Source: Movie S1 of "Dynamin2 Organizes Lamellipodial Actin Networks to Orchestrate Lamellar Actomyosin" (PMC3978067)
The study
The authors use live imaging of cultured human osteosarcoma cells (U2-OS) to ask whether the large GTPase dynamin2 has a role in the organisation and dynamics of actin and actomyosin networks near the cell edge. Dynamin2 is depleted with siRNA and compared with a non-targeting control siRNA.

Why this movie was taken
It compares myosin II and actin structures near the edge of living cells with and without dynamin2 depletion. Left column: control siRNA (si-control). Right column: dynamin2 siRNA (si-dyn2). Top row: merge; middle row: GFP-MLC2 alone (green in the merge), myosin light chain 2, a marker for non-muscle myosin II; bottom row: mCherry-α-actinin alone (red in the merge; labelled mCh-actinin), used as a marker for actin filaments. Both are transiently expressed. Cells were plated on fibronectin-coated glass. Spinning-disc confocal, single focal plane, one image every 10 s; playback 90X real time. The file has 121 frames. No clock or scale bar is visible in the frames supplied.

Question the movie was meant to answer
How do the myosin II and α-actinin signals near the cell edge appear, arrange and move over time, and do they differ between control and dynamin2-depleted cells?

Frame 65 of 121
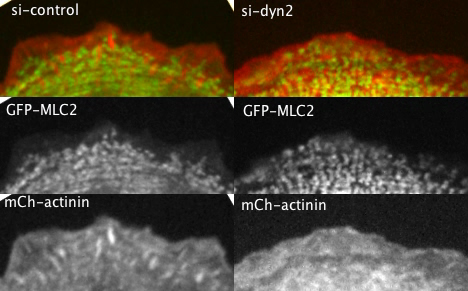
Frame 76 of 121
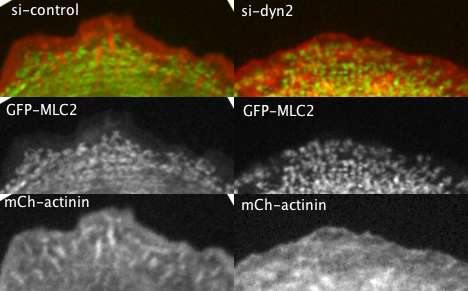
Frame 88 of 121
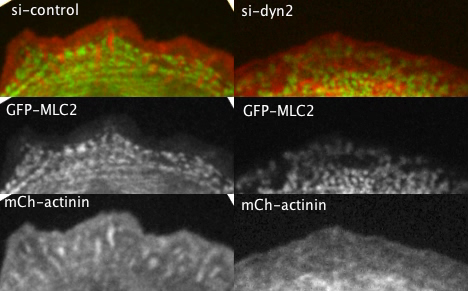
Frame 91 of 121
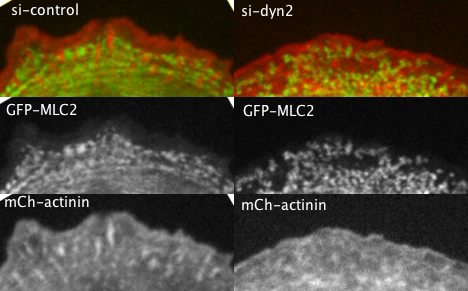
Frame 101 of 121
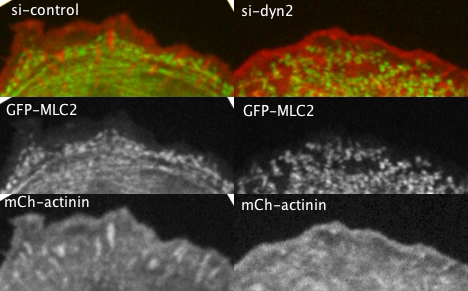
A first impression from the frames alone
The long streak's brightness cycles with the state of the edge ahead of it. Seen: the streak brightens around frames 62-66, 83, 97-103 and 117, and is dimmer around 73-76, 86-90 and 110-111. Bright phases tend to fall when the margin ahead is narrow, pointed or drawing back. Dim phases tend to fall when it has spread into a broad lobe. The streak hardly moves throughout. Inference: the anchored bundle may gain crosslinker or filaments under load as the edge retracts and lose them while the lamellipodium extends past it, so the anchor would take part in the protrusion cycle. A folded-back ruffle or thickness change over the streak could also cause this, and only a few cycles are visible.

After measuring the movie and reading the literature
One anchored actin streak brightens after edge retracts
In one control cell, the outer part of one nearly fixed α-actinin streak usually got brighter within about 10-20 seconds of the cell edge ahead of it drawing back (8-9 of 10 retractions), but three other streaks in that cell and twelve streaks or adhesions in two other movies did not clearly do this, and the cause is untested.

The relation between brightness and edge motion is real enough to measure in one streak of one control cell. It does not clearly generalise, and its cause is untested.

Retractions of the edge ahead of the streak were picked from edge velocity alone. The outer rows brightened by more than 5% after 9 of 10, and the next rows after 8 of 10, where about half of all frames would qualify anyway; the inner rows managed 6 of 10. All 8 brightness maxima followed net retraction, although the retraction before frame 64 was small. The correlation with edge velocity is -0.77 and -0.68 for the outer two thirds in frames 58-121, with a 10 s delay; the earlier window has the same sign but mixed significance. Flank-subtracted outermost rows are weaker (-0.46, p=0.22).

The reader's description needs narrowing. The predictor is edge velocity, not lobe width; frames 97-103 are not bright in raw values; the inner streak does not take part; and no period is shown.

Three neighbouring streaks do not follow their own edges. In Movie S6, 8 of 29 retractions were followed by brightening, exactly the base rate; in Movie S7, 34 of 74 against 35% expected, weak at best. Many of those streaks are further from the edge, noisy or saturated, so the absence is not decisive.

In two of the three largest events a bright cap or patch at the edge reaches the streak tip just before the maximum, and the delay tends to grow with depth. I therefore prefer arrival of actinin-rich material from the collapsing protrusion. GFP-MLC2 rises there too, so ruffle thickness contributes, but the correlation survives regression on flanks and GFP. The third event has no cap; the streak compacts into a bright blob, which would also suit load-driven reinforcement. GFP-MLC2 is an imperfect volume marker and no force was measured, so merging, overlay and reinforcement cannot be separated.

All five main figures were opened. The paper shows this cell and describes actinin at adhesions, actinin cables from retracting protrusions in a mutant, and lamellar actomyosin partly derived from retracting protrusions, but I found no plot or statement of streak brightness against edge velocity. The nearest paper opened, PMC4167701, couples adhesion maturation to edge cycles with integrin. What is left as new is a delayed intensity relation in a single streak. Imaging many near-edge streaks with α-actinin, paxillin and a soluble marker would settle it.

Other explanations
1) Ruffle or thickness overlay as the whole cause (about 25%). For: GFP-MLC2 on the axis rises as much as actinin or more: +21 to +36% in event 1 (rows 29-35), +50 to +60% in event 2 (rows 26-32); in event 1 the left flank rises by about the same absolute amount as the streak. Against: events 2 and 3 are largely streak-centred, and the correlation survives regression on flanks and GFP. GFP-MLC2 is an imperfect volume marker.
2) Load-dependent gain of crosslinker or filaments, the first reader's idea (about 12%). For: event 3 has no cap and the streak compacts (half-maximum length 17 to 12 px, maximum 0.90 to 1.41, content 15.2 to 17.1, frames 113-119). Against: outer part only; no effect in neighbours; no paxillin change at the one S7 adhesion with a core hit. No force measured.
3) Chance in one selected streak (about 10%). For: one streak, chosen after viewing, no clear repeat. Against: 8-9 of 10 retractions, 8 of 8 maxima, same sign in the earlier window.
4) Scaling, bleaching or focus (about 3%). Scale jumps exist, but the effect is local and survives flank regression.

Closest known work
Nearest opened: PMC4167701, Hu 2014 (passages): filopodia adhesions mature only where the neighbouring lamellipodium cycles. Same: adhesion-associated structure coupled to edge cycles. Differs: β3-integrin and vinculin, and intensity rises on contact with the advancing or pausing lamellipodium. It cites Giannone 2004 (periodic contractions and rearward actin waves) and Giannone 2007, neither read (PMC5219974 unavailable).
PMC3978067, source (opened): actinin at adhesions, actinin cables from retracting protrusions; no intensity-velocity relation.
PMC2535565 (opened passages): edge cycles, flow and adhesions; new adhesions form in advance and retraction; no actinin intensity in the passages read.
PMC2910478 (opened passages): α-actinin at the proximal part of filopodia, some thicken and move inward; no fixed streak against edge velocity.
Left as new: only the roughly 10 s delayed anticorrelation between edge velocity and the distal α-actinin of one fixed streak.

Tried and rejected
General property of streaks: rejected by 3 neighbours and S6 (8 of 29, base 0.28), not clearly supported by S7 (34 of 74, base 0.35). Lobe width as predictor: weak. Whole-streak response: inner rows do not follow. S6 column scan: nothing special at streak columns. Neighbour streaks in a check reach nominal p=0.01-0.04 only at lags of -3 or -4 frames, brightness leading the edge, so they do not support the claim. 'Ahead of the streak' signal in a check was undefined and not used. Saturation and repeated frames: not the cause. One S7 adhesion was seeded twice in a check and is counted once.

